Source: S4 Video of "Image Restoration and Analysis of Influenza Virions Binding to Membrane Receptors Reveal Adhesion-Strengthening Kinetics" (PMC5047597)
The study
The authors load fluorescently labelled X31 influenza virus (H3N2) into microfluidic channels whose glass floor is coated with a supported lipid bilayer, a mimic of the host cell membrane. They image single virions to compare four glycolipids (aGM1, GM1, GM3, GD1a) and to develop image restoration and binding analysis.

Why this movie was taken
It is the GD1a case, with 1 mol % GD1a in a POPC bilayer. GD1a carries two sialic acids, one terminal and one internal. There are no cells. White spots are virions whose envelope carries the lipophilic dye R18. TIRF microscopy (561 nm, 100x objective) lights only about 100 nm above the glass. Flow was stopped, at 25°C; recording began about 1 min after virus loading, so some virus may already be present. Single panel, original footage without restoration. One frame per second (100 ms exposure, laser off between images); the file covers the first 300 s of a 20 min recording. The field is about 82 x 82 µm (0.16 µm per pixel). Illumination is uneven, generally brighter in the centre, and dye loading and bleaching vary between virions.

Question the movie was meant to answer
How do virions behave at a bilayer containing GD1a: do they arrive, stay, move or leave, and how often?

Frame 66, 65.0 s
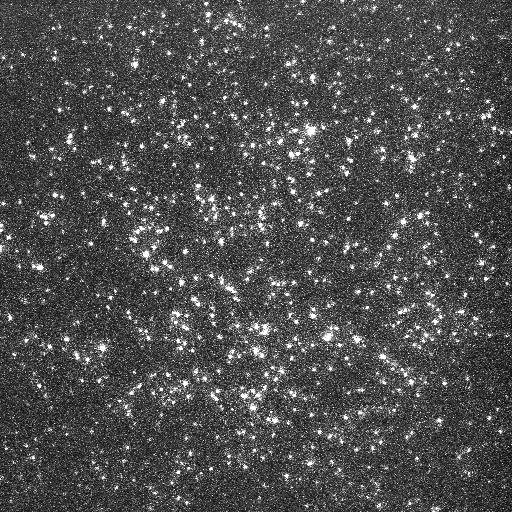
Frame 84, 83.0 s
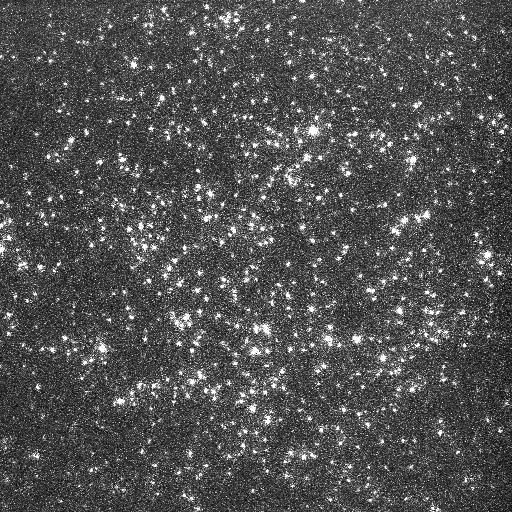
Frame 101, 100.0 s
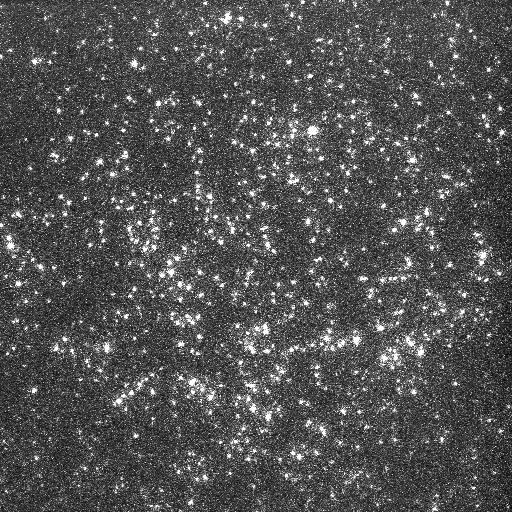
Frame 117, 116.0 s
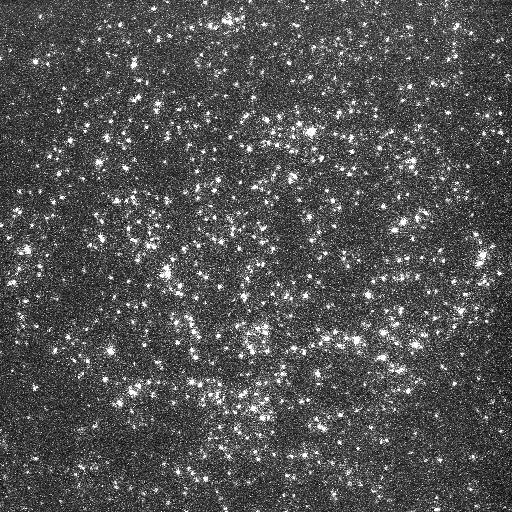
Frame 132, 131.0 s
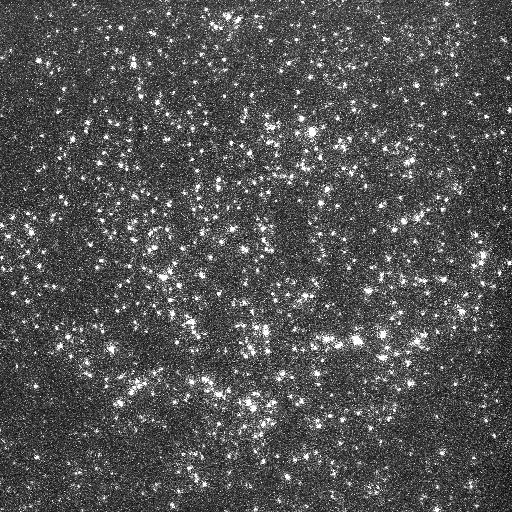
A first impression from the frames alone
A bright particle creeps about 2 µm in one direction for over a minute, then locks in place. Seen in sampled frames: from about 65 s a bright particle moves steadily toward the centre of the field, with little sideways displacement. It covers roughly 2 to 2.5 µm by about 160 s, then stays within a few tenths of a micrometre to 299 s. The notes treat slow motion as free carriage on diffusing GD1a and do not describe this particle. Flow or stage drift is unlikely, since the bright particle at lower right moves the opposite way while held virions stay fixed. Inference: persistent slow motion followed by arrest could be a heavily bound particle walking by HA exchange, perhaps biased by neuraminidase cutting GD1a behind it, until it meets a defect or gains more contacts. Passive slow diffusion can also look directional in a single track, so the direction is only suggestive. Two seemingly linked particles are also possible because I see only sampled frames.

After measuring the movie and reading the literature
A bright virus creeps, then settles; cause undecided
One very bright flu particle, or clump, really did land, sit for about 22 seconds, creep 2.6 micrometres in a nearly straight line and then settle; it was the straightest of 93 mobile particles tested, but one such track among so many does not show that the virus walks by itself.

What could not be tested comes first: there is no neuraminidase inhibitor, no second GD1a recording and no view of particle shape, so the cause of this motion is open.

Influenza on a ganglioside bilayer can slide slowly because each weak contact keeps letting go and rebinding. Did one bright particle do more, walking one way and then locking?

The particle is real and is one object. It is absent at frame 65, lands at full brightness in frame 66 and is followed without a gap to frame 300. It stayed put for 22 s, crept 2.6 µm between frames 88 and 168 at about 35 nm/s with sideways spread of only 0.16 µm, wandered loosely until about frame 210, then settled to about 0.1 µm jitter with a slow residual drift. Held particles show only about 0.1 µm of common drift.

Slow displacement is common here: 157 of 383 GD1a tracks moved at least 1 µm within a minute, against 0 of 92 on GM3, where an implanted mover was recovered. Crowding on GD1a may add some false links; that was not tested. GM1 and aGM1 have too few tracks.

Is it directed? Against random walks built from its own steps, net distance gives p about 0.01-0.06. Straightness, chosen after seeing the track, gives about 0.003, and straightness with distance at most 0.00175. The track ranks first of 93 mobile tracks; corrected for 93, these become about 0.2-0.3 and 0.06-0.16. The test is also conservative, since 30 of 93 tracks spread less than their own surrogates. Both facts leave room for a genuine exception. Against general walking, only 3 of 93 tracks are straight at p<=0.05, where 4.7 are expected, and mean directional memory is nil beyond the first 5-s lag, although 86 of 100 simulated walkers were flagged. Settling is not rare: 11 of 27 movers settled, without a null model.

The authors already report diffusing and stop-and-go virions on GD1a and attribute strengthening to added contacts; the figures I opened plot no trajectory (Fig 10 unopened). Directed motion is published for filaments on fixed receptors, where spheres are expected to lose direction; lipids here are fast and the stock spherical. An unseen membrane line could also confine sideways motion, but averaged images show none.

The observation stands with corrected timing. Rebinding with a chance straight run is favoured at about 65%; walking by this one particle is neither shown nor excluded.

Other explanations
1. Guidance along a membrane line or boundary (one-dimensional diffusion), about 15%. For: y MSD stays at 1.4-1.9 px² while x keeps growing. Against: averaged maps show no line of traffic along the path. One track.
2. Neuraminidase-biased walking, about 12%. For: 35 nm/s near-straight path, first of 93 mobile tracks in straightness, joint p at or below 0.00175 uncorrected; conservative test. Against: about 0.06-0.33 after correction; 3 of 93 straight tracks where 4.7 are expected; lipids are fast (dye D 0.36 µm²/s, FRAP) whereas published simulations kept bias only up to about 0.01 µm²/s, for filaments, and expect spheres to lose direction; stock described as spherical, though a clump may not be. The deciding inhibitor test cannot be run.
3. Local flow or a moving patch, about 3%. For: a track 54 px to the left moved +17.3, +1.4 px in the same window. Against: step correlations -0.18 to +0.19; nearer neighbours moved differently (one moved +5.6 px in x, another -6.5) and pair correlations are about zero at all distances.
4. Identity swap, drift, focus or bleaching, under 1%: gap-free tracking, constant signal, held particles.
Remainder, about 4%: unlisted causes.

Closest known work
NEAREST: PMC5047597 (source, opened): same movie; reports surface-diffusing and stop-and-go virus on GD1a and adhesion strengthening. Left as new: a per-frame track of one particle and a directionality test over 93 mobile tracks, which found no population bias.
PMC6516830 (opened in passages): filaments move persistently for several µm on fixed sialic acid; nearest published result to the walking reading. Differs: filaments, fixed receptors, population evidence.
PMC5366856 (opened in passages): R18-labelled Aichi2 crawls (<0.2 µm/s) and glides on fetuin glass as a two-dimensional random walk, D 1.1e-2 µm²/s, blocked by zanamivir. Differs: fixed receptors.
PMC10214370 (opened in passages): mobile (about 1e-3 µm²/s) and immobile influenza on gel-state gradients, no directional bias observed.
PMC8421089 (review, opened in passages): describes Müller et al. 2019, influenza diffusion on fluid bilayers as a readout of bound lipids; the original was not found in the open set.
PMC12871715 (preprint, opened in passages): reovirus particles go from directed to confined motion on planar membranes; other virus and mechanism.
PMC6107293, PMC5752937: seen in search only, not opened.

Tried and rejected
Identity swap and drift: rejected. Shared local flow with the left neighbour: not supported by step or pair correlations. Movers converging on the field centre: mean inward cosine 0.04 +/- 0.11. First tracker run returned nothing; rewritten. The 'p null straight/alpha' lines of a check compare mismatched columns and are discarded; checks replace them. A check also showed more high net/diffusion ratios than its Brownian null (95th percentile 19.7 against 7.8); I do not rely on this because tracks held at the floor value of D inflate the ratio, but it points against my reading. The straightness statistic was post hoc. Some source text was read before the measurements were finished. Not run: a null for settling, a false-linking test at GD1a density, power at the focal D.

